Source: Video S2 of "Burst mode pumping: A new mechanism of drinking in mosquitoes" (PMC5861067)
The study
The authors use synchrotron x-ray imaging and fluid modelling to study how two muscular pumps in the head move liquid food. Wild-caught female Aedes mosquitoes (A. vexans and A. cinereus, data pooled) were anaesthetised with nitrogen, glued to a pin at the thorax, and had the proboscis tip placed in a drop of feeding solution.

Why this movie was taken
It collects sequences used to measure pump timing. Lateral projection views of the head; the 5% glucose solution contains iodine, which absorbs x-rays, so fluid appears dark. Food passes from the food canal of the proboscis through the cibarial pump, pharynx and pharyngeal pump to the esophagus. Air-filled tracheal tubes are also visible. Recorded at 30 frames per second; field of view 1.3 x 1.0 mm. Title and credit cards are included; playback speed and specimen order are not stated.

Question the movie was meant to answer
How do the two head pumps fill and empty during drinking, and how is their timing related?

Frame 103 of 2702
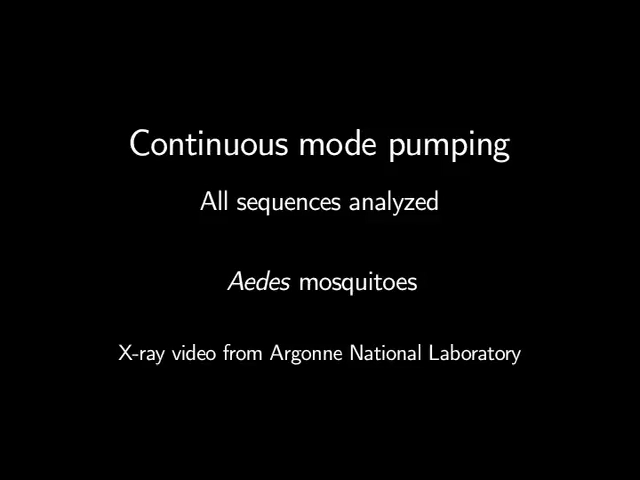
A female *Aedes* mosquito drinks with two muscular pumps in series inside her head. The long, narrow food canal of the proboscis resists flow strongly, so she must generate suction to draw liquid through it. In mosquitoes generally, dilator muscles running from the head capsule pull the stiff cuticular wall of each pump outward; the chamber enlarges, its pressure falls and liquid enters. When the muscles relax, the wall springs back and expels the liquid. The cibarial pump, nearest the proboscis, passes food through the pharynx to the larger pharyngeal pump farther back, which delivers it to the esophagus. Valves between the parts are thought to limit backflow.

The experiment tests how these two cycles are timed. If the pharyngeal pump expands while the cibarial pump empties, the liquid is handed on rather than pushed back toward the proboscis. Iodine in the sugar solution makes each chamber's filling visible as x-ray absorption, although a lateral projection cannot give its full volume directly.

No animal is in view yet: the opening card only announces "continuous mode pumping", presumably repeated regular strokes, in *Aedes*. The state of both pumps, and their phase relationship, therefore remain to be seen.

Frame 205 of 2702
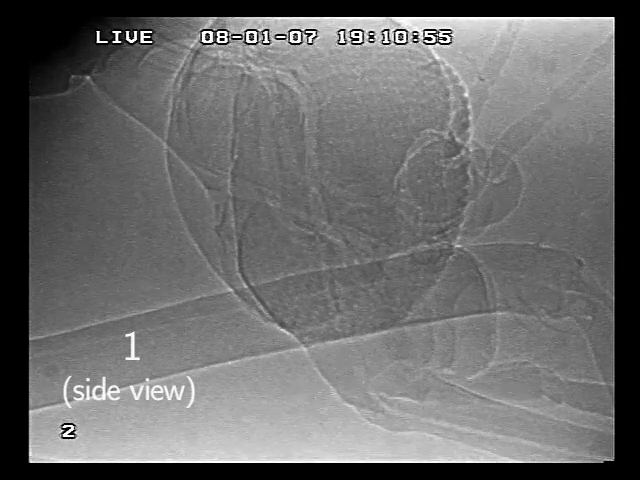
The first female is drinking: two parts of her food path darken with iodine solution and clear again about four times a second. Her head is seen from the side, with the eye facets and antennal pedicel at the face. One pulsing region lies beneath the curved, probably air-filled trachea near the neck, where the pharyngeal pump should be. The other lies inside the clypeus, where the cibarial pump sits. Her head nods by roughly 15 µm over about three seconds, but the darkening lies within the head, not along moving outlines, so nodding is a poor explanation.

The companion Video S1 replays this same recording slowly enough to time the strokes. In each of eleven, the cibarial pump is darkest, and so probably fullest, about 0.07 s before the pharyngeal pump. The pharyngeal pump fills briefly as the cibarial pump clears, as expected if food is handed backward. *Aedes togoi* shows a similar delay, with its pharyngeal pump expanding near the end of cibarial expansion (PMC4738329). The broad shaft across the lower head is probably a leg and does not pulse.

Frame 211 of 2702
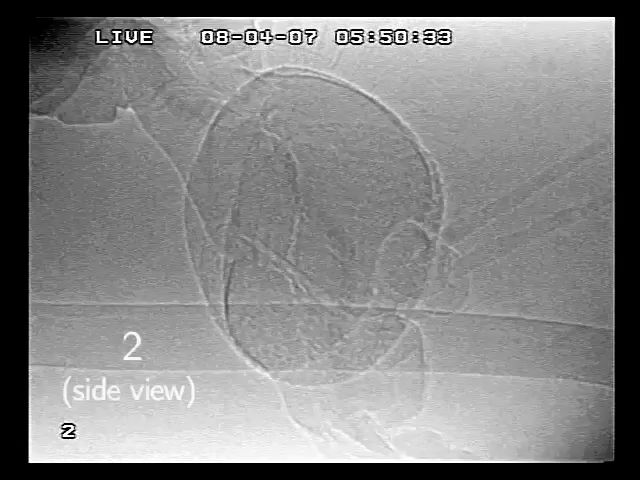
The biology jumps here from one animal to another: a second female replaces the first, and the recording clock has moved on nearly three days, so the difference between the two views is not a pump stroke. Her head lies in the same orientation, with the neck at the back, the antennal pedicel at the face and the clypeus below it. In mosquitoes, the cibarial dilators attach inside the clypeus, and the pharyngeal pump lies farther back, below the brain and toward the neck.

The branching lines crossing mid-head are probably air-filled tracheae, which can be displaced when a pump swells and so may help reveal its movement. No distinctly absorbing, iodine-filled chamber stands out yet, which fits nearly empty pumps or too little contrast.

Comparing the two heads, the long rear line I treated as a possible pump wall is more likely the compound eye's hind margin, and the similar shaft here makes a mounting support as plausible as a leg.

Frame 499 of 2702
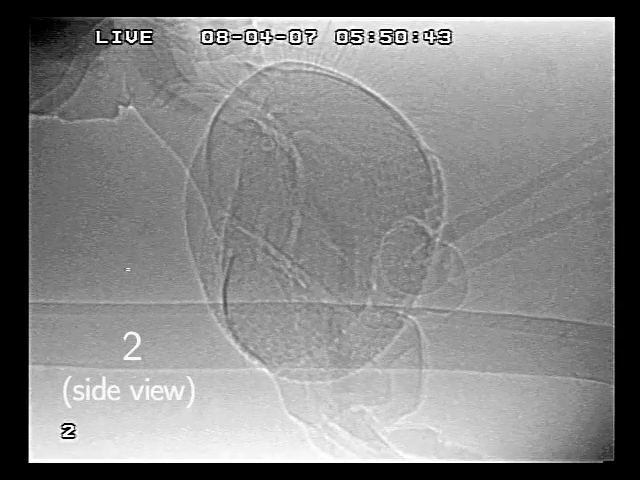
The second female drinks through these ten seconds, working a pump inside the clypeus while her head only drifts by about 10 µm. A narrow, elongated region running into the clypeus, where the cibarial pump should lie, repeatedly darkens with iodine solution and clears. Its fluctuation is nearly three times that of the tissue on either side, so it is not image noise, and it has no head edge that could produce it. It often reverses within a third of a second, so strokes are fast, though their exact rate is not fixed.

The pharyngeal pump is harder to see. The curved trachea above it lifts by up to about 6 µm at isolated moments and then returns, as it would if a briefly swelling pump pushed it. The tissue below it does not darken clearly in step, so pharyngeal filling is inferred only from that displacement.

No chamber keeps its load, which fits small strokes that fill and empty fully. In this female the timing between the pumps remains unmeasured, because the trachea's movement does not follow the cibarial cycle closely enough. The motionless shaft now looks more like a support than a leg.

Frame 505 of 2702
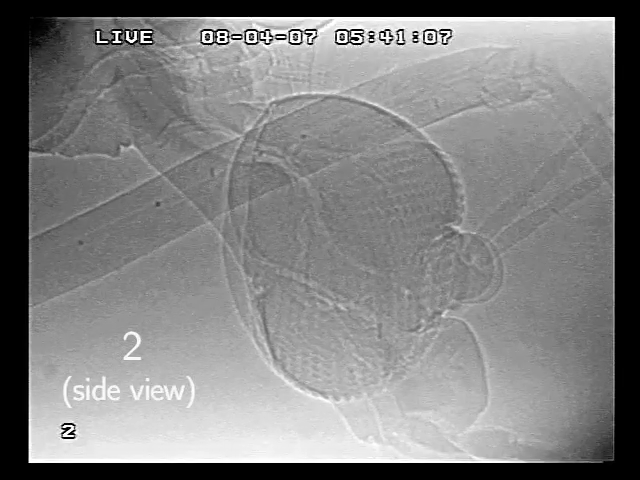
The difference here is another cut, not a pump stroke: the clock steps back almost ten minutes on the same morning. The specimen number and the notched thoracic outline behind the neck are unchanged, so this is probably the same female recorded earlier, with her head and limb held differently. The broad shaft now slopes across her head and ends in what looks like a joint, so it is more likely a leg than the support I last favoured.

The curved trachea again arches over the rear of the head, in the same relation to the neck, which strengthens the case that it runs along the roof of the pharyngeal pump. The tissue beneath the arch absorbs more than that just above it, which would fit a chamber holding some iodine solution. However, the lower limit of this dark patch is the edge of the leg, so its shape does not measure filling. No stroke, and no timing between the pumps, can be read across this break.

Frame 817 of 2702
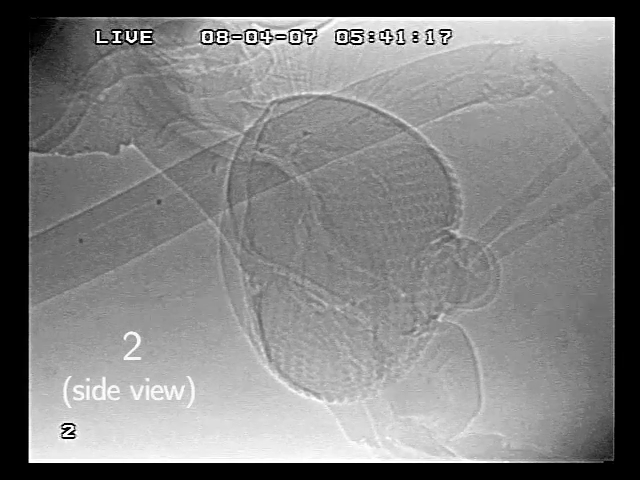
The second female keeps pumping, and here her two pumps can be related: the trachea arching over the pharyngeal pump tends to rise when the cibarial pump clears. The cibarial pump is the narrow region at the clypeus that darkens and clears repeatedly, well above the surrounding tissue. The association is moderate but unlikely to be chance. It fits the pharyngeal pump expanding as the cibarial pump empties, so that liquid is handed backward. The trachea usually moves only 2-3 µm, with one brief lift of about 10 µm some eight seconds in, when the absorbing space beneath the arch also looks taller.

Her face also drifts slowly: the clypeus and antennal pedicel move about 10-15 µm toward the neck while the back of the head barely moves. This is probably a slight tilt at the neck, and the link between the pumps survives when such whole-head movement is removed. The patch beneath the arch shows no lasting gain or loss, giving no sign that fluid accumulates there.

In the last second or two the neck begins to fluctuate in absorption, which could mark food entering the esophagus or soft tissue shifting with each stroke.

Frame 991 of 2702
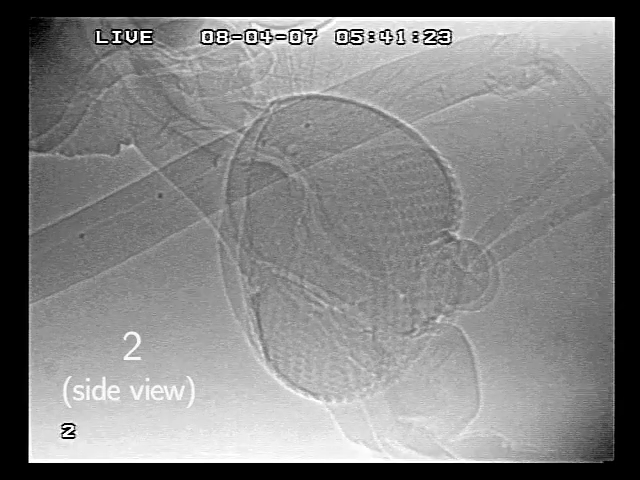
The second female continues alternating strokes for another six seconds, with her neck now the most changeable region. As before, the trachea over the pharyngeal pump tends to rise when the region at the clypeus, the cibarial pump, clears. A wall pulled outward by dilators and then springing back would move the trachea this way. Its shifts are only 2-4 µm and leave no lasting change of position, so a fuller arch at any one moment is a phase of a stroke, not gradual swelling.

The neck's absorption swings several times more than it did when this recording began, and overall the tissue absorbs less than before. Neck tissue next to the head tends to darken as the cibarial pump clears, and tissue farther toward the thorax darkens weakly about a sixth of a second later. That order fits boluses passing down the esophagus, although folding neck membrane could contribute and no single bolus can be outlined.

The leg crossing the arch moves by less than about 10 µm, and the clypeus and antennal pedicel are nearly steady, so neither limb movement nor head tilt explains the alternation. Stroke rate cannot be fixed at this sampling, but the opposing phase agrees with the first female's.

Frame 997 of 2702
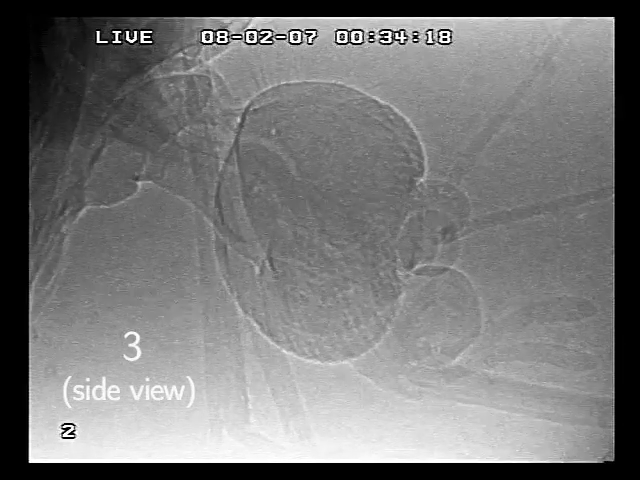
The recording moves to a third female, filmed about two days before the second, so the change in head shape and posture is a difference between animals and tells us nothing about a stroke.

Her anatomy helps locate the pumps. A curved, probably air-filled trachea again arches over the rear of the head near the neck, and the tissue beneath it absorbs more strongly. No broad leg crosses this region, so the absorbing patch cannot be explained by a leg's edge, as it could in the second female. That strengthens its reading as the pharyngeal pump, perhaps holding some iodine solution, although overlapping muscle and brain could also add absorption.

Her clypeus bulges clearly below the antennal pedicel, with the mouthparts leading away from it. The cibarial dilators should lie inside, but no filled cibarial chamber stands out. With only this new starting posture, neither pump's phase can be assigned.

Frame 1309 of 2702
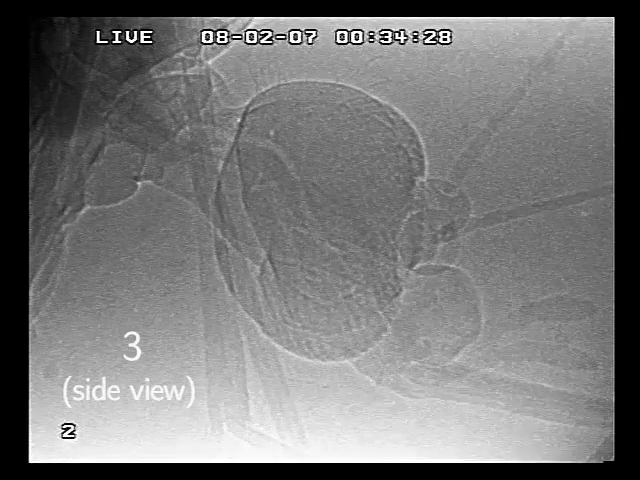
The third female is pumping: a narrow, slightly curved region at the base of the clypeus darkens with iodine solution and clears repeatedly for ten seconds. It has the place and elongated form expected of the cibarial pump. It fluctuates nearly twice as much as the tissue on either side, while the rounded outline of the stiff clypeus stays put apart from a head nod of several micrometres. Dilators pulling on the pump's flexible wall would do this without deforming the clypeus.

The trachea arching over the pharyngeal pump mostly keeps its place, but it lifts by about 6 µm at a few isolated moments and drops back at once. Brief expansion of the pump beneath could push it up. The absorption below changes no more than ordinary tissue, so muscle, brain and eye may mask small pharyngeal strokes.

Neither pump accumulates iodine solution. The tracheal lifts do not follow the cibarial cycle closely enough to say which pump leads in this female.

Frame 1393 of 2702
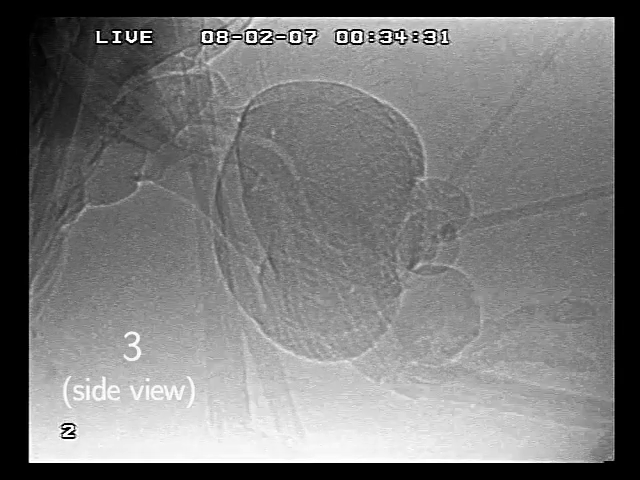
The third female's neck tissue changes while her head stays nearly fixed, probably as food passes into the esophagus. A small arched boundary just behind the head sharpens, fades and returns over about three seconds, and the tissue behind and beneath it changes in density. Across her recording, this tissue tends to darken when the cibarial pump at the clypeus clears. That link favours liquid leaving the head over unrelated neck-muscle contractions, although a fold of soft neck membrane pushed by each stroke would also fit. No compact bolus can be followed toward the thorax.

The cibarial pump continues to darken and clear during this interval, showing that she is still drinking. The trachea keeps its general arch over the pharyngeal pump, and the tissue below neither fills nor clears lastingly. The lower neck cuticle and rear head margin barely move, so head tilt is a poor explanation. The pharyngeal pump's own phase remains hidden in this female.

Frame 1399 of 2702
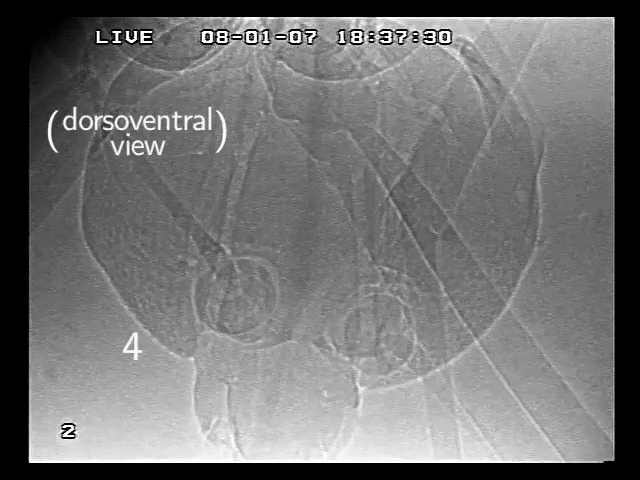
The third female's sequence ends without a readable stroke, and the recording cuts to a fourth specimen filmed about six hours earlier, so nothing that differs across the cut is pumping. This head is seen dorsoventrally, an exception to the lateral views described for the series. Her large eyes flank the midline, the paired round antennal pedicels sit at the face, and the clypeus projects between them toward the proboscis.

The new axis changes what a stroke should look like. The mosquito cibarial pump is known to fill mainly by its roof lifting, which here lies along the beam, so filling should appear as stronger iodine absorption more than as a moving outline. The pharyngeal pump also has side walls with their own dilators, so it should widen visibly.

A faint absorbing band along the midline, between long paired lines that are probably tracheae or tentorial struts, lies where the food path should run. Whether it holds iodine solution, and either pump's phase, cannot be judged from one view.

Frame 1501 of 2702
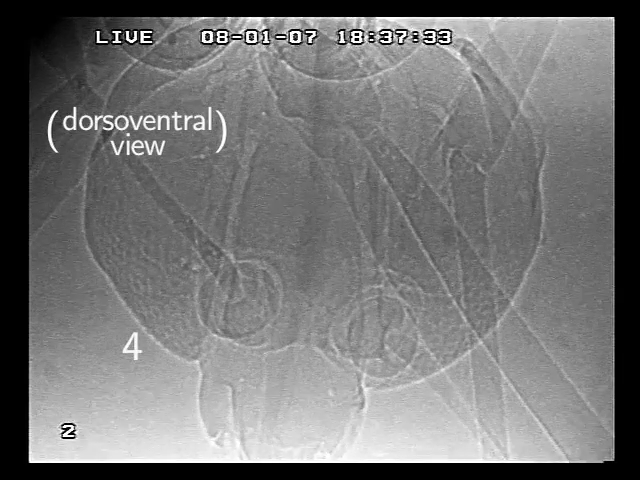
The fourth female moves a leg while her food path shows no readable stroke, so the clearest activity here belongs to her limbs rather than her pumps. The jointed limb overlapping one eye slides outward by roughly 0.1 mm, mostly in the first second or so, while the broader diagonal shaft stays nearly in place. Such uneven, limb-specific movement suggests active leg muscles in an animal no longer fully anaesthetised, although a passive shift is possible.

Her eyes and clypeus move together by about 10 µm near the end, probably a small turn or tilt at the neck. Lines inside the antennal pedicels also shift, as head tilt or movement of the antenna could cause.

The absorbing midline band persists without lasting darkening, clearing or widening. The long lines beside it keep their spacing, which fits tentorial struts or tracheae better than moving pump walls. Brief strokes could still fall between these half-second views, so pump timing remains unresolved.

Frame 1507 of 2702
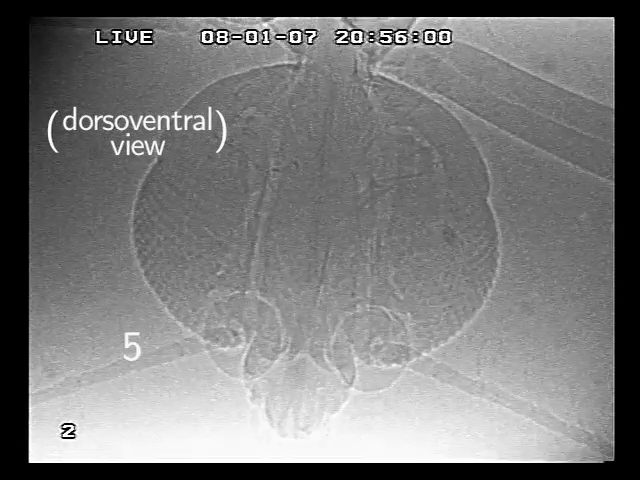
The recording moves to a fifth female, filmed a little over two hours after the fourth, so the differences across this break are not pump strokes. She too is seen dorsoventrally, so the fourth was not the lone exception to the lateral views that I took her for.

Her posture gives a clearer path for food. The antennae spread to either side from their pedicels, the clypeus projects between them, and the leg lies behind one eye instead of crossing the head. Long lines again flank the midline from the neck toward the antennal bases, as in the fourth female, which supports their being fixed anatomy such as tentorial struts or tracheae.

The tissue between them is slightly more absorbing, especially near the neck, where the pharyngeal pump should lie, but muscle and brain overlap there and no sharp-edged, iodine-filled chamber stands out. Widening of that region would now be the best sign of filling; neither pump's phase can be assigned yet.

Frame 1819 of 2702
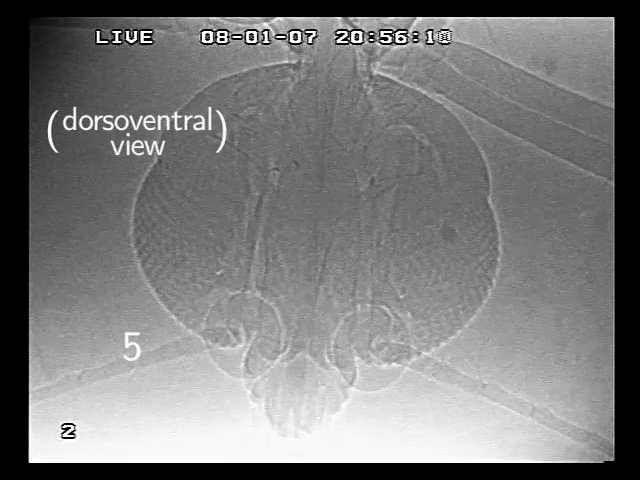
The fifth female is drinking steadily: two midline regions darken with iodine solution and clear two to three times a second while her head capsule holds still. The stronger lies at the clypeus, between and just beyond the antennal pedicels, and is the cibarial pump. The weaker lies toward the neck, between the paired struts or tracheae, and is the pharyngeal pump. Midline tissue between them does not pulse this way, so neither head tilt nor uneven illumination is a good explanation.

The companion Video S1 replays the first three seconds of this recording slowly and shows the handover. The cibarial pump darkens gradually, then clears within about a tenth of a second just as the pharyngeal pump darkens sharply. In eight successive strokes the pharyngeal pump peaks about 0.06 s after the cibarial peak, then clears while the cibarial pump starts refilling. Pressure should therefore drop in the receiving pump as the other expels, limiting backflow toward the proboscis. *Aedes togoi* also has a long cibarial expansion followed by a short pharyngeal one (PMC4738329).

The long paired lines keep their spacing, as fixed anatomy should. Neither region darkens lastingly, so what enters each pump also leaves it.

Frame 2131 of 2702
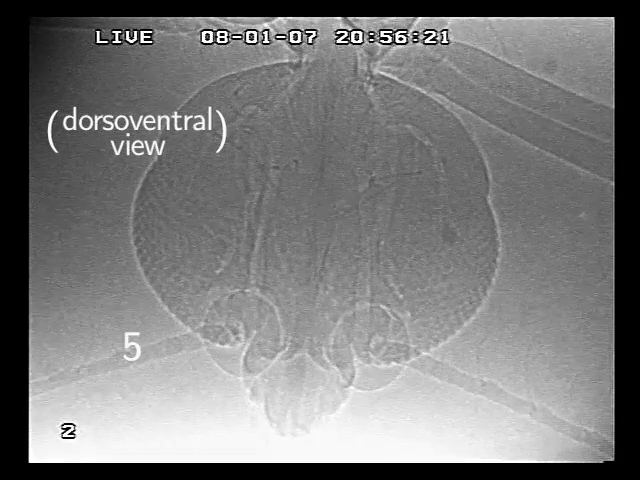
The fifth female goes on pumping for another ten seconds with her head capsule, pedicels and clypeus still. The cibarial pump at the clypeus keeps darkening and clearing over the same range as before, so its strokes have not weakened visibly. The pharyngeal pump near the neck also fills and empties repeatedly, with slightly smaller swings. It still tends to be pale when the cibarial pump is dark, as alternating pumps should be, although this opposition is less distinct than earlier.

Neither region's average absorption drifts, so fluid is not accumulating in the head and intake is matched by delivery to the esophagus. Her antennae shift very slightly at most, which leaves little limb or neck activity to confuse with pumping. The cibarial roof moves along the beam in this view, so its stroke appears as a change in absorption with no moving outline.

A curved line on the inner side of one eye becomes clearer toward the end. It is probably a trachea, but its sharpness also varied earlier, so this says little about pumping.

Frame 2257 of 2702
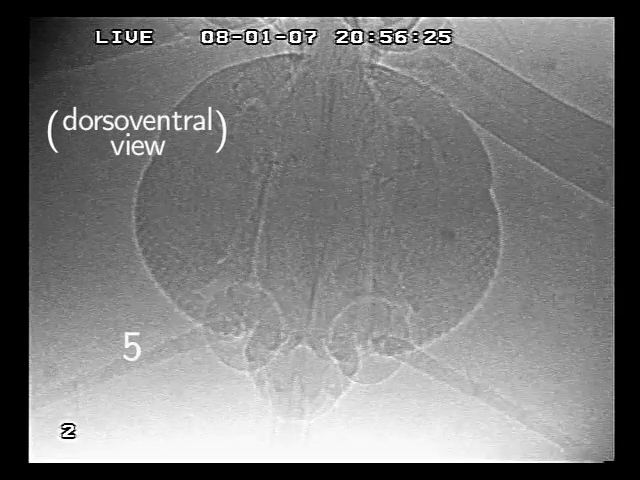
The fifth female stops pumping here, and only then starts to move. Her cibarial pump still darkens and clears at first, staying rather full. About 1.8 seconds into the interval it clears within a sixth of a second and does not refill. The pharyngeal pump, which last filled less than a second earlier, also stays pale and steady. Her head has not yet shifted when this happens, so the loss of absorption is real emptying and not an effect of tilt.

The antennae begin to swing within about half a second of the stop, the head follows, and the leg behind the eye shifts by some 30 µm only in the last second. By the end the pedicels and rear head margin have moved about 20 µm toward the neck, and the clypeus looks shorter and rounder, so the head has probably pitched.

She may have ended the bout and then pulled back from the drop. Alternatively, the proboscis may have lost contact and drawn in air, which would also make the pump pale. Waning anaesthesia could explain the movements, but the order, pump first and limbs later, makes them an unlikely cause of the stop through simple displacement.

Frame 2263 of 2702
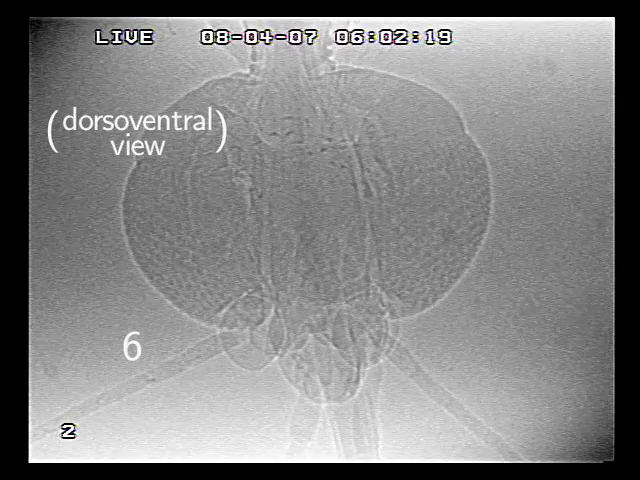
The recording moves to a sixth female, filmed about two and a half days after the fifth, so none of the differences across this break is a pump stroke. She too is seen dorsoventrally, and no leg crosses her head, leaving the food path less obstructed than in the fourth female. Her antennae spread from their pedicels, and the rounded clypeus lies between them, with shafts beyond it that are probably the proboscis and maxillary palps.

Long paired lines again flank the midline, now seen in three females, which strengthens their reading as fixed struts or tracheae. Near the neck, short curved edges cross between them. These could be tracheal branches or the rear wall of the pharyngeal pump, and only the pump wall should move rhythmically.

The midline tissue behind the clypeus absorbs slightly more in a diffuse patch, but without a chamber outline it could be muscle or brain rather than iodine solution. Neither pump's phase can be assigned from this starting posture.

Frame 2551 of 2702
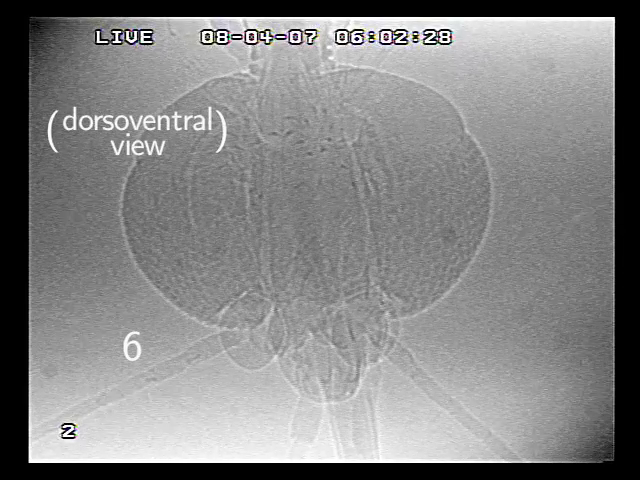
The sixth female pumps in fits: midline tissue near the neck darkens and clears several times, pauses for about two seconds, then starts again. The darkening is confined to a narrow midline band where the pharyngeal pump should lie and is about twice the variation of the tissue beside it. A second midline patch, just behind the antennal bases, darkens largely together with it, perhaps slightly earlier. It is probably the cibarial pump or the channel joining the two, but her pitched head makes this uncertain.

Both regions are pale during the pause, so the pumps were probably empty and resting. Fillings before and after it appear roughly half a second to a second apart, though faster strokes could be disguised at this sampling.

The irregular, beaded lines beside the midline, probably tracheae, spread apart by a micrometre or two when the pharyngeal band is dark. A filling pump that pushes neighbouring air tubes outward would do this. Eyes and clypeus shift only a few micrometres and as a whole, which cannot change that spacing. No iodine accumulates, and the two regions do not alternate clearly here, so their order stays open.

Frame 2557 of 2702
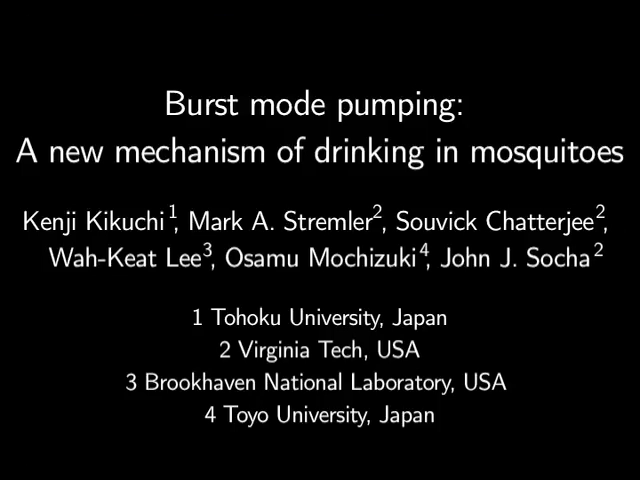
None of the six females is shown switching how she pumps. The recording ends on a credit card, and "burst mode pumping" there is the study's title, not a stroke seen in these sequences, which were announced as continuous mode.

The study reports two drinking programs from the same muscles. In continuous mode, small, rapid cibarial and pharyngeal strokes reciprocate. In burst mode, a single large-volume stroke makes a much greater pressure drop and flow, but modelling gives it a far higher power cost. Small repeated strokes are therefore the economical way to drink; a burst might help clear a bubble or blockage from the narrow food canal. A companion clip, dated about two seconds after the second female's first sequence here and with her head in the same pose, shows such a burst: the space beneath her arched trachea fills far more darkly than in any stroke seen here.

The best support for reciprocation came from the first and fifth females, whose cibarial pumps were fullest some 0.06-0.07 s before their pharyngeal pumps. The second female's tracheal arch agreed, rising as her cibarial pump cleared. None of the pumps kept its iodine, as brief, balanced strokes require.

